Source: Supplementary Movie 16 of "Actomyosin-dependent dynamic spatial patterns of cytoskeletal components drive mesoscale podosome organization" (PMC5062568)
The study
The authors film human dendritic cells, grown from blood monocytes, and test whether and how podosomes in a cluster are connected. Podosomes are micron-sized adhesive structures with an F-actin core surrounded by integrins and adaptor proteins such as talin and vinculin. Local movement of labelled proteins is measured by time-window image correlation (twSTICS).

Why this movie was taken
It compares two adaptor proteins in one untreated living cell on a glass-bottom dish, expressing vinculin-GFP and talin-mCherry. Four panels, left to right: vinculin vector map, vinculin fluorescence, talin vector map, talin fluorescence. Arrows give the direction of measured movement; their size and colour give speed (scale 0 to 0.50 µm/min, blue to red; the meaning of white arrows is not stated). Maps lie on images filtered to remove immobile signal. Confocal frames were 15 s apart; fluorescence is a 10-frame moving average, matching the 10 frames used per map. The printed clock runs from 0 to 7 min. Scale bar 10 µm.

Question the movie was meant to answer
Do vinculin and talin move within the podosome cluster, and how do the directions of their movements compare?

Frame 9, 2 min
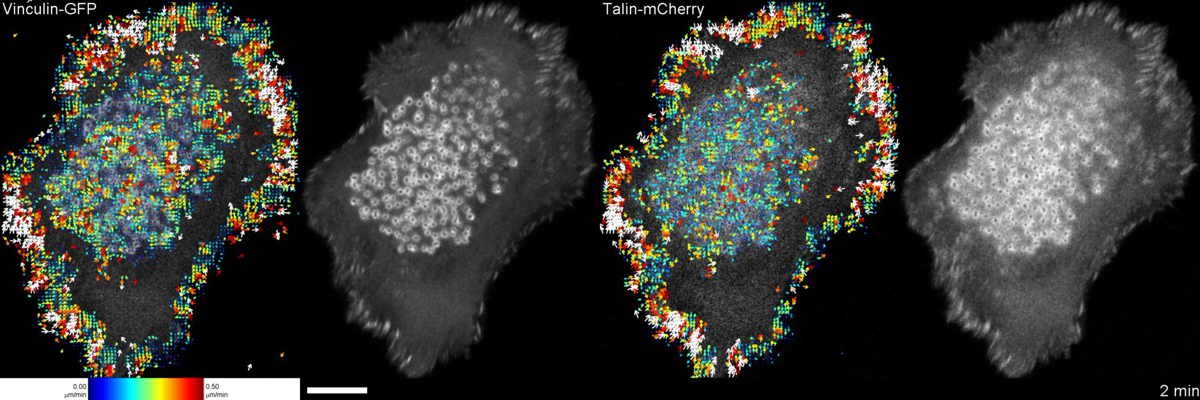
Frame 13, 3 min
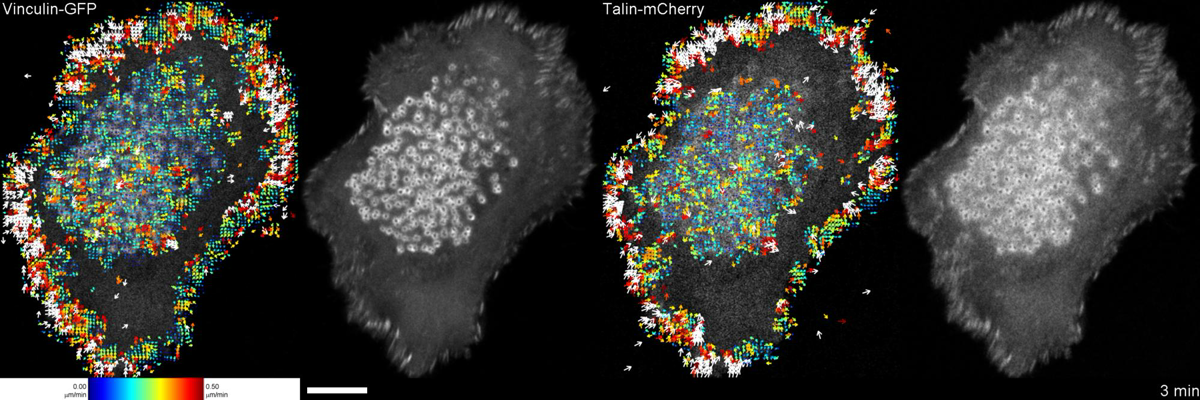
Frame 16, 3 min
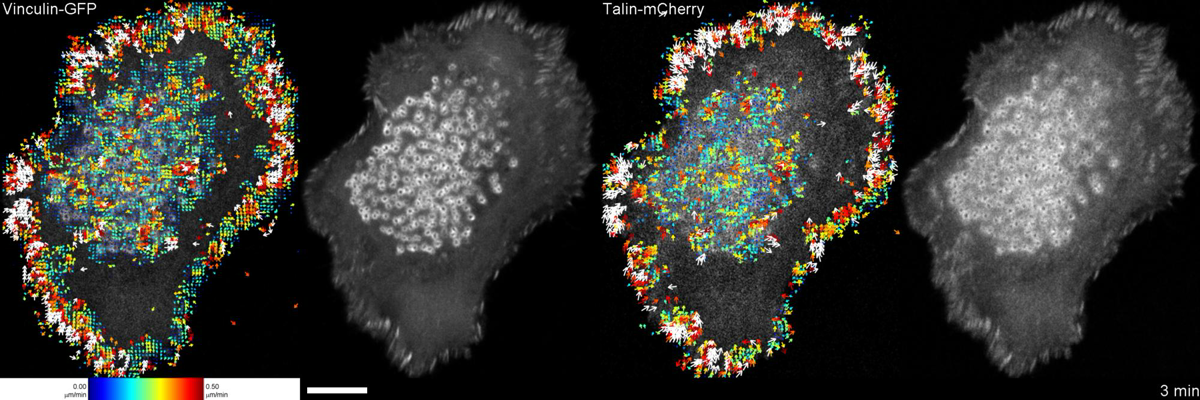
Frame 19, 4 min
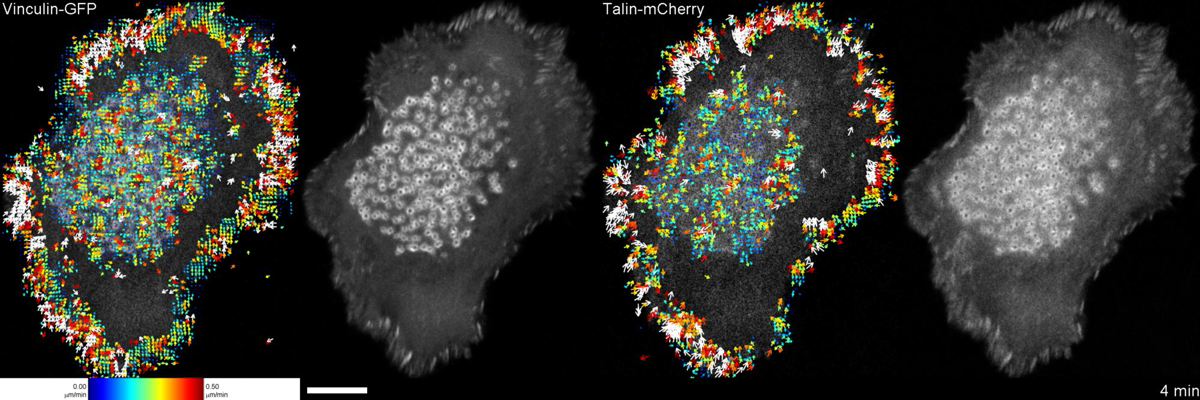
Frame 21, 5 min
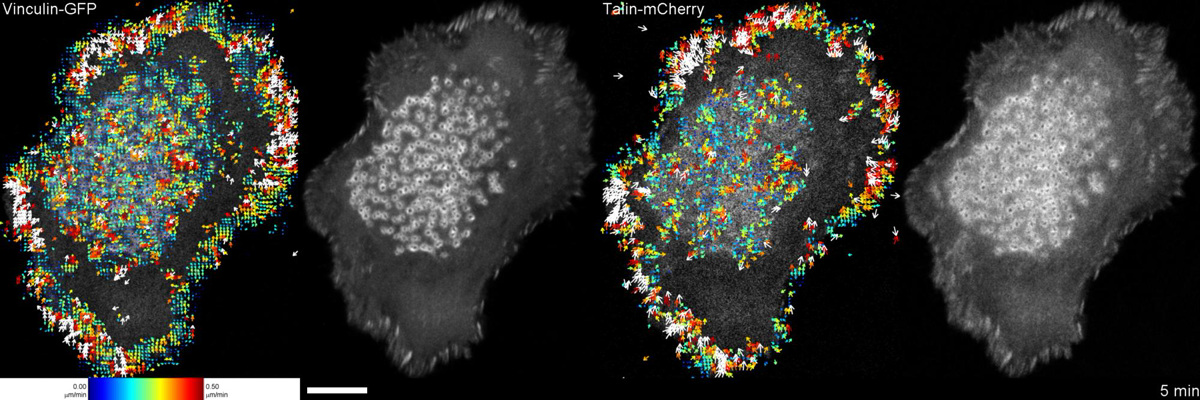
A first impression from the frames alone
Cluster corner and facing edge adhesions move toward each other at about the same time. Seen: talin forms an off-scale group at the lower corner (about frames 12-16) whose arrows point out of the cluster, with vinculin leaning the same way. From about frame 13 the concave edge facing that corner gains its own fast to off-scale talin group. Its largest arrows (about frames 16-19) point roughly into the cell, and the group dwindles by about frame 24. Few vectors lie in the gap. Inference: this converging pair could be a contractile actin bridge pulling a podosome group and edge adhesions together, so force links would extend beyond the cluster to focal-adhesion-like sites. The notes treated the two movements separately. Alternatives are independent edge retraction plus one remodelling corner podosome, or coincidence amplified by overlapping 10-frame windows. The border arrows are only roughly aligned with the axis joining the two sites.

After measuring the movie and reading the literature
Converging fast arrows are mostly a filter artefact
In this one cell, fast arrows do appear at a podosome-cluster corner and at the nearby cell edge at about the same time, but the fluorescence shows one podosome fading and edge adhesions creeping slowly, and the shared timing is best explained by a background-removal step that exaggerates speeds near the middle of a recording.

Untestable here first: no actin or myosin was imaged and nothing was cut, so a bridge cannot be directly excluded. This is one event in one cell.

The claim was that a corner of the podosome cluster and the facing cell edge moved toward each other. Both groups of off-scale arrows are present and overlap in time. The corner arrows point out of the cluster. The edge arrows mostly run up the image, across the line joining the sites. Only 3 of 8 adhesion tracks drift even slightly toward the corner, and the adhesion inside the fast group drifts away in both channels.

The fluorescence tells a plainer story. One corner podosome fades, after a small outward drift, without the micron-scale outward travel the arrows imply. Edge adhesions creep at 0.06-0.21 um/min; four of eight tracks were faster during the event than later, three slower. One of three border points moved inward by about 0.1 um.

Why does everything look fast together? Fast arrows rise and fall around the whole rim, highest near frame 15 of 31. The method removes each pixel's average over the whole series. Steady fading or creep then leaves least signal in mid-series, where fitted speed inflates: simulated creep of 0.06 um/min reads 0.31, and uneven fading gives false flow. On the movie's own images, filtering only frames 1-20 or 12-31 moved the rim speed peak to about 11.5 or 20.5-22.5, in both channels, with the same shift at 4 of 4 local measurements. Measured without the filter, the rim's rate of change is flat, and the edge site changes no faster in mid-movie. Three of four other movies have a mid-recording excess of fast arrows, two of them somewhat late; their unfiltered change rates show no such peak. The fourth was inconclusive.

Matched border-edge sectors correlate no better than mismatched ones, so nothing marks this pair out.

The paper's figure of this cell crops its vectors to the cluster interior; its outside-cluster figure is from another cell. I found no mention of the filter's timing effect in what I read.

Limits: averaged, compressed images and a simplified fit gave lower speeds than the authors'. The corner's outward direction was not reproduced with frames 12-31. The filter may have used 100 frames rather than the 40 I infer. The corner's own change rate rose modestly in mid-movie, as real fading would. The caution concerns speed and synchrony over time; it does not by itself overturn the paper's direction correlations.

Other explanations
(a) Contractile bridge pulling the two sites together: about 2%. For: rough overlap in time, corner arrows point outward, about 0.1 um inward border shift at one point. Against: edge arrows and the nearest adhesion do not head for the corner, podosome fades rather than travels, rim-wide timing. Untested: no actin or myosin channel, no cut.
(b) Independent real events truly faster at that time (podosome loss, adhesion sliding): about 11%. For: fading is real; 4 of 8 adhesion tracks faster then; corner change rate mildly up. Against: edge and rim change rates do not rise, timing follows the filter. Weaker versions of these events are the raw material of the artefact.
(c) Stage drift, focus or bleaching: about 2%. Against: tracks differ in direction and the border is nearly still; talin brightness drops near frame 12 and could add residue.
(d) Oversampling, compatible with all: each group spans about one 2.24 um analysis square (about 13 px) and windows share 90% of frames, so it is roughly one measurement (inference).

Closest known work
Nearest opened: PMC5062568 (source). Same: this cell, same filter, edge flow and within-cluster correlation. Differs: no cluster-to-edge link, no timing caveat in the parts read.
PMC11987581 (opened by keyword): same method on podosomes, discusses superimposed flows and says earlier work subtracted the immobile fraction; no mid-series speed peak in passages read.
PMC9189428 (opened by keyword): monocyte podosome mechanics, centripetal peripheral traction ring and contractile podosome network; no converging corner-edge pair.
PMC6858452, PMC9953007 (not opened, abstract openings only): actin/myosin links between podosomes or adhesions.
Left as new: only a caution on this method's speed-versus-time readings; four searches are too few to claim it is unreported. No new biology remains.

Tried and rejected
Automatic arrow fitting: visibly failed, discarded. First fading simulation without a full window scan: static controls gave noise vectors; redone. Whole-rim refilter at full density: no output, rerun on 164 sites. Own-window filter control: noise-dominated, uninformative. Sector pairing: no excess. s10 as a peak-per-series test: inconclusive. My earlier statements that the border does not retract and that adhesions were as slow during the event as at most sites afterwards were too strong and are corrected.

